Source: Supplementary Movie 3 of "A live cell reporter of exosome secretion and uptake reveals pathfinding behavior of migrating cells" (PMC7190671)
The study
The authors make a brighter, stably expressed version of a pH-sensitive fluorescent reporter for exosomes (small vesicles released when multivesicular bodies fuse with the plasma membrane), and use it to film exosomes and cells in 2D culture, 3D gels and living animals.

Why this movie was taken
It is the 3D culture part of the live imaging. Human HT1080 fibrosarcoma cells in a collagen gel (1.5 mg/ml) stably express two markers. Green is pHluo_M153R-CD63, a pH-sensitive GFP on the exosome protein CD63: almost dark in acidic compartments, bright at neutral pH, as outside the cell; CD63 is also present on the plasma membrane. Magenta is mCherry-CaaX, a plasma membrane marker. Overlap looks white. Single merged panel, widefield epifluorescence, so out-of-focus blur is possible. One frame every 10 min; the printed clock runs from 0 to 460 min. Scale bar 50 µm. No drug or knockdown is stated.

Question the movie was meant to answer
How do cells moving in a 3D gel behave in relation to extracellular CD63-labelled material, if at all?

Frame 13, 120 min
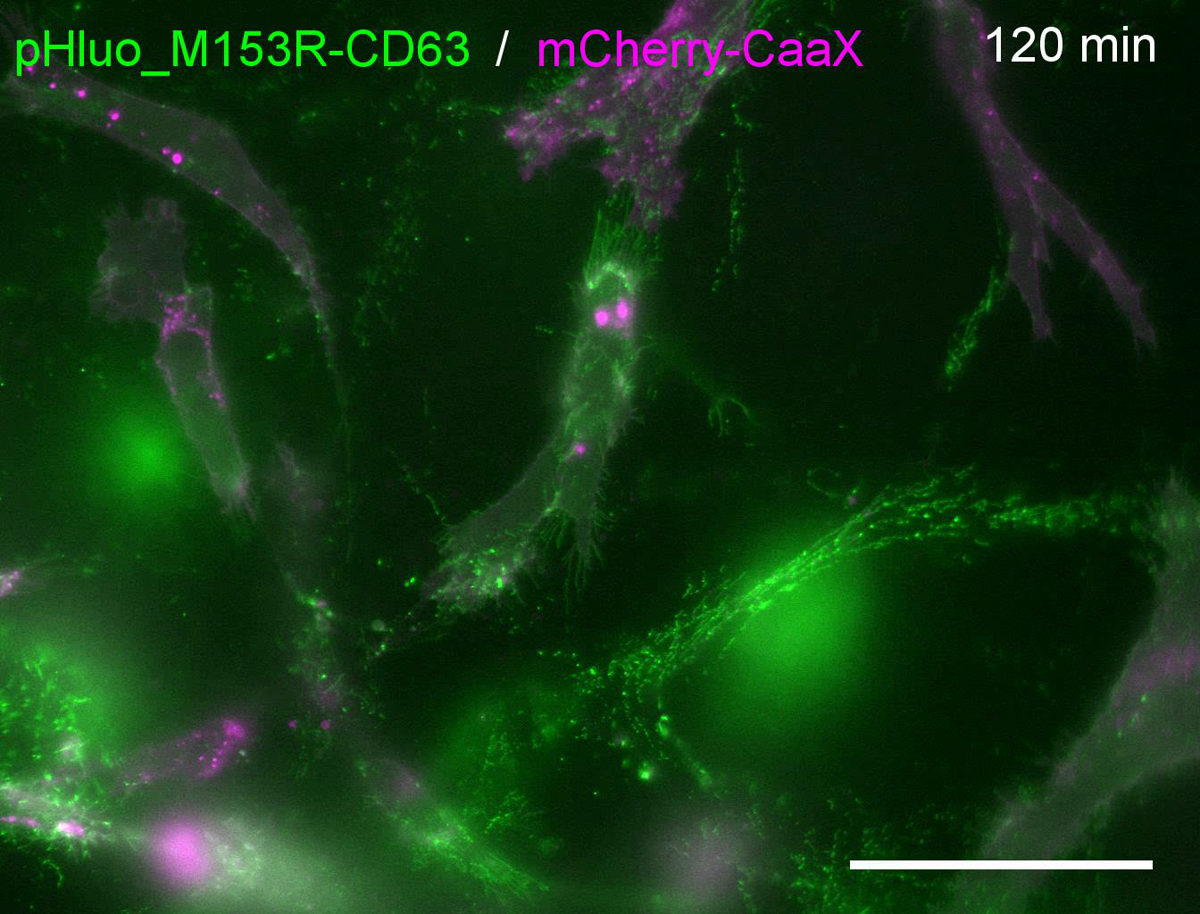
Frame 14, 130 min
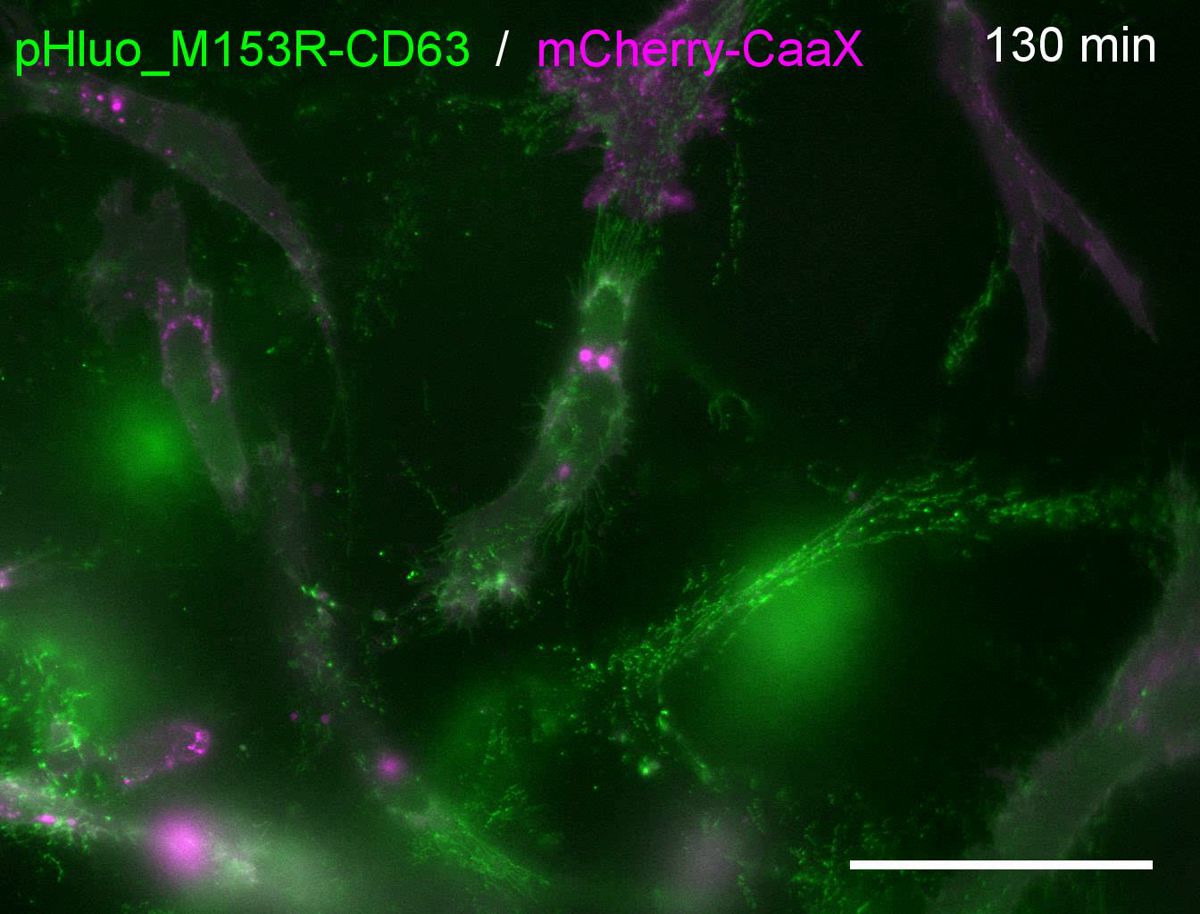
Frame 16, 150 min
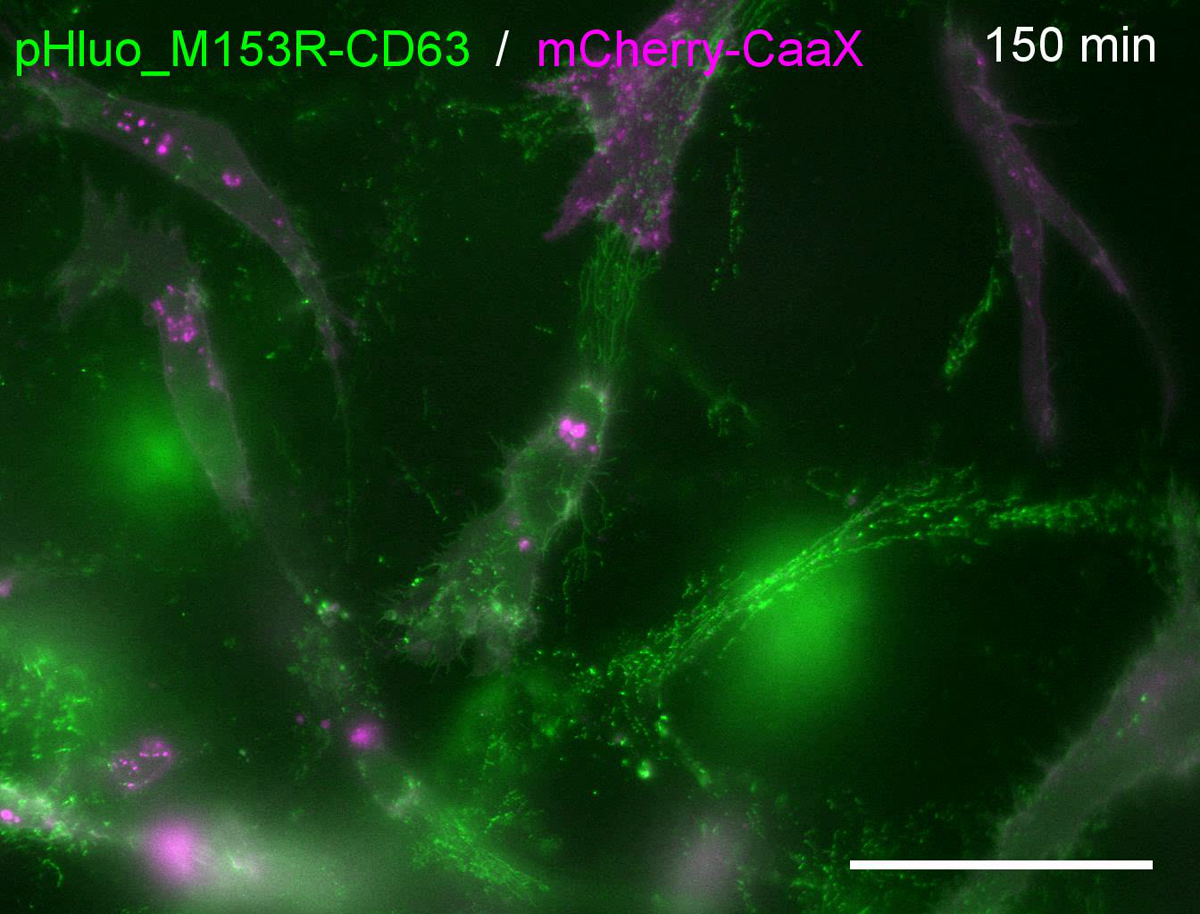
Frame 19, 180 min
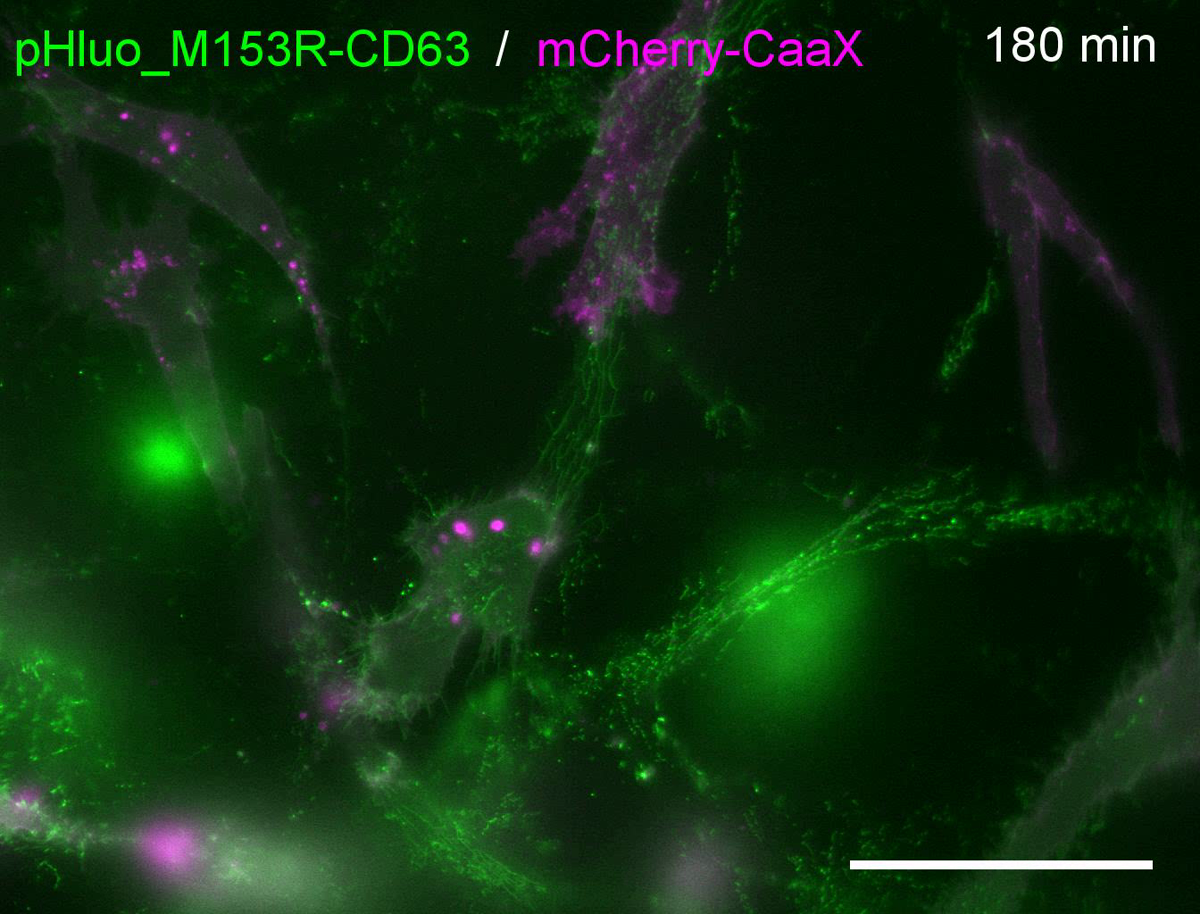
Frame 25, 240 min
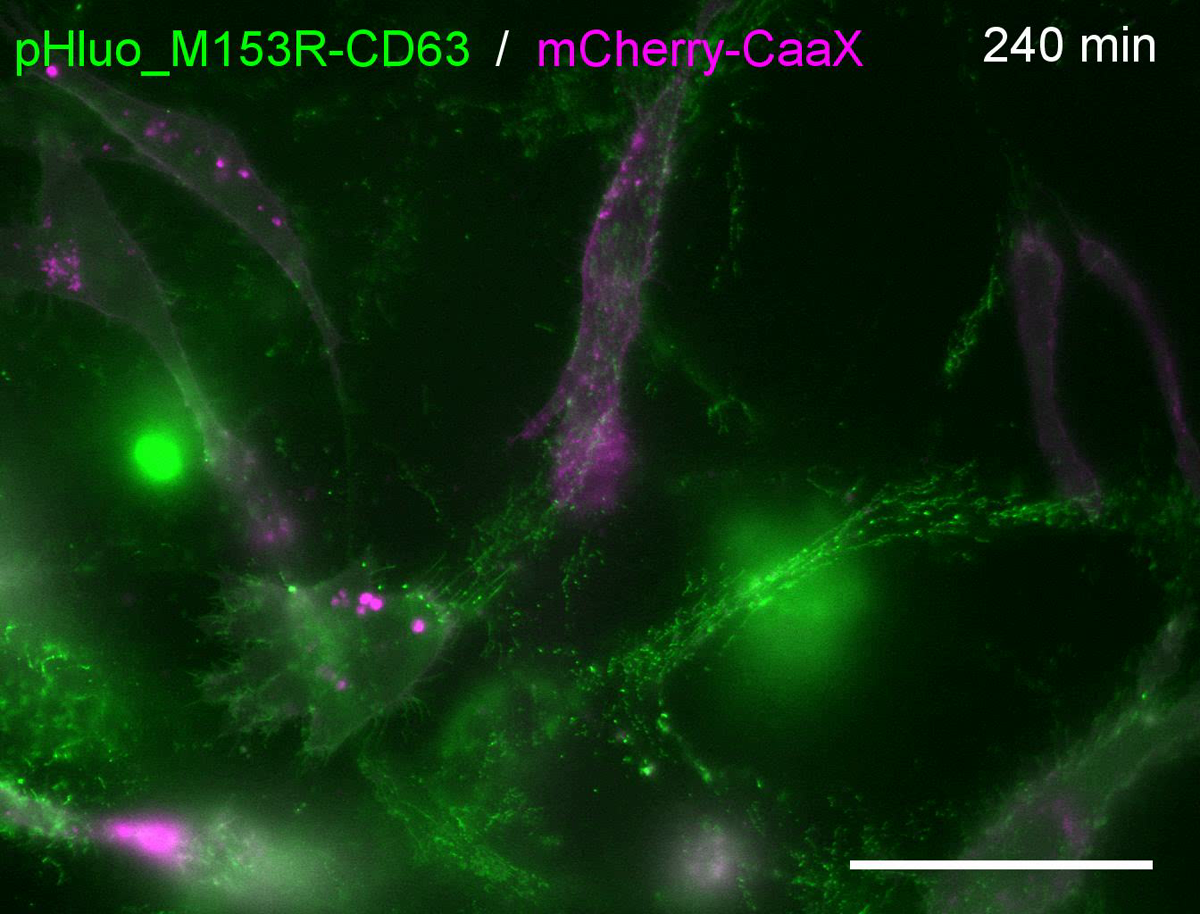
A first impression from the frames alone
A CD63 deposit is no longer visible after a cell has sat on it and moved off. Seen: a cluster of CD63 puncta occupies this spot from about 110 to 190 min. The leader covers it from about 200 min. A diffuse CD63 glow lies at roughly that place inside the leader's outline at 230-270 min and then fades. Once the leader's rear has passed (about 320-360 min), the exposed gel shows no comparable cluster. A few sharp puncta nearby, also near the leader's path, persist to 460 min. Inference: an empty site after uncovering is stronger evidence of removal than a punctum lost under a cell, because masking no longer applies. Uptake with acid quenching, dragging, defocus, or earlier removal by the spindle cell would all fit. My notes did not make this before/after comparison.

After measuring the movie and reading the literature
A cell carries off one vesicle clump
In one case in a collagen gel, a crawling cancer cell reached a row of vesicle-marker spots, the spots closed up into one bright body at its edge, and the body moved about 12 µm with the cell, leaving the old place empty.

The decisive tests, a pH-stable red tag on CD63, depth stacks and a collagen channel, do not exist for this movie. What follows is one event seen in one widefield plane, with an untested cause.

The first reader saw CD63 puncta in the gel, a cell sitting on them, and bare gel afterwards. For the bright upper row this is right about the place: 7-10 sharp spots before, none or one in frames 39-47 when it lies open, while an uncovered pair 10 µm away persists. For the faint meshwork below I can say nothing firm, because retraction fibres, glow and the follower lie over it.

The upper material does not vanish on contact. Peaks at x 304, 330 and 347 in frame 21 stand at 297, 306 and 324 in frame 23 and are one by frame 24. That body then moves with the leader's edge, about 12 µm in all, to frame 36. An uncovered punctum nearby is pulled 2-2.5 µm and stops, so gel traction contributes but is too small alone. Two measurements weaken a simple gathering story: control-normalised green dips by about 30% during the merge and recovers three frames later, and an automatic linker kept only one of the three clumps. I therefore claim that at least part of the cluster was carried, at 0.7. Uptake on the spot is less likely, since the paper's median from uptake to acidification is 7 min and the body stays bright for hours. Its sudden loss at frame 37 may be uptake, defocus or dispersal.

Elsewhere the picture is mixed. In 2D Movie 2, 7 of 27 long-covered sites kept half their contrast, against 78 of 106 untouched ones. But 23 of the 27 lie in one patch crossed mainly by one cell, and among briefly covered sites 4 of 5 and 6 of 10 survived in two other areas. Contrast loss there cannot tell moving from uptake. Movie 7 offers six sites. On nanopatterned dishes most deposits stay put. Removal is thus not general, and I saw no second case of carrying.

The paper uses this movie for pathfinding, and Fig. 4c ends before the event. It reports engulfment, acidification and slight reorganisation in 2D; its Supplementary Information does not address overrun deposits in 3D. What is left as new is a single carried cluster in a 3D gel.

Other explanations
1. Uptake with acid quenching at the site: about 0.1 for the bright cluster. For: uptake and acidification are measured in the paper; the dip at f24-26 allows partial uptake. Against: a bright body is followed for hours. Still possible for the lower puncta and for the end at f37.
2. Gel displacement alone: about 0.1. For: neighbours move 2-2.5 µm. Against: the body moves about 12 µm and continues after the neighbour stops.
3. The carried body is other material (new secretion, spindle-cell remnant, material retracted by the leader) and the cluster went elsewhere: about 0.15, overlapping with 1 and 2. For: dip then rise at f24-27, broken links. Against: peaks close up frame by frame and one is present at every frame.
4. Defocus or bleaching: under 0.05 for the bright cluster. Against: uncovered spots nearby persist to 460 min.
5. Earlier removal by the spindle cell: under 0.05. Against: the cluster is bright at f17-22, when the leader arrives.

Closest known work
PMC7190671 (source, opened) is the nearest. Same: migrating HT1080 cells contact, engulf and acidify CD63 deposits, and slightly reorganise deposits at the rear. Left as new: one cluster in a 3D gel closing up and being carried about 12 µm while still bright.
PMC9091308 (opened, passages): EV-rich hyaluronan trails followed by other cells; internalisation while moving over trails is only suggested.
PMC9270958 (opened, passages): neural crest cells leave CD63-pHluorin trails; deposited EVs are taken up by nearby cells. No carried clump in the passages read.
PMC10198726 (abstract only): leader neural crest cells remodel punctate fibronectin; similar idea, other material.
PMC9023195 (abstract only): released migrasomes taken up by surrounding cells.
PMC4435734 (abstract only): exosome secretion aids directed movement.
Heusermann et al. (filopodial entry) is cited by the source; my search did not return it.

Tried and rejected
- Mean brightness of the lower site: leader glow and display scaling dominate.
- +/-5 px pattern correlation: the neighbouring control moved further than that; replaced by +/-25 px with a null.
- Bundle as pattern control: r about 0.2 even between early frames. Its spot sum also falls after frame 28, so I normalised to other structures.
- A second 3D chain of puncta crossed by the leader (f8-30): filled by the leader's own retraction fibres; no verdict.
- Movie 2 pooled count: misleading alone, so split by place. Matching at 17 px is uninformative, and at 11 px the loss is weaker (ratio 0.47 against 0.93).
- My first statement that green was conserved to within 1.5-fold hid a 30% dip at the merge; now stated.
- The literature searches on trail removal, matrix pulling and filopodial capture gave no direct match.

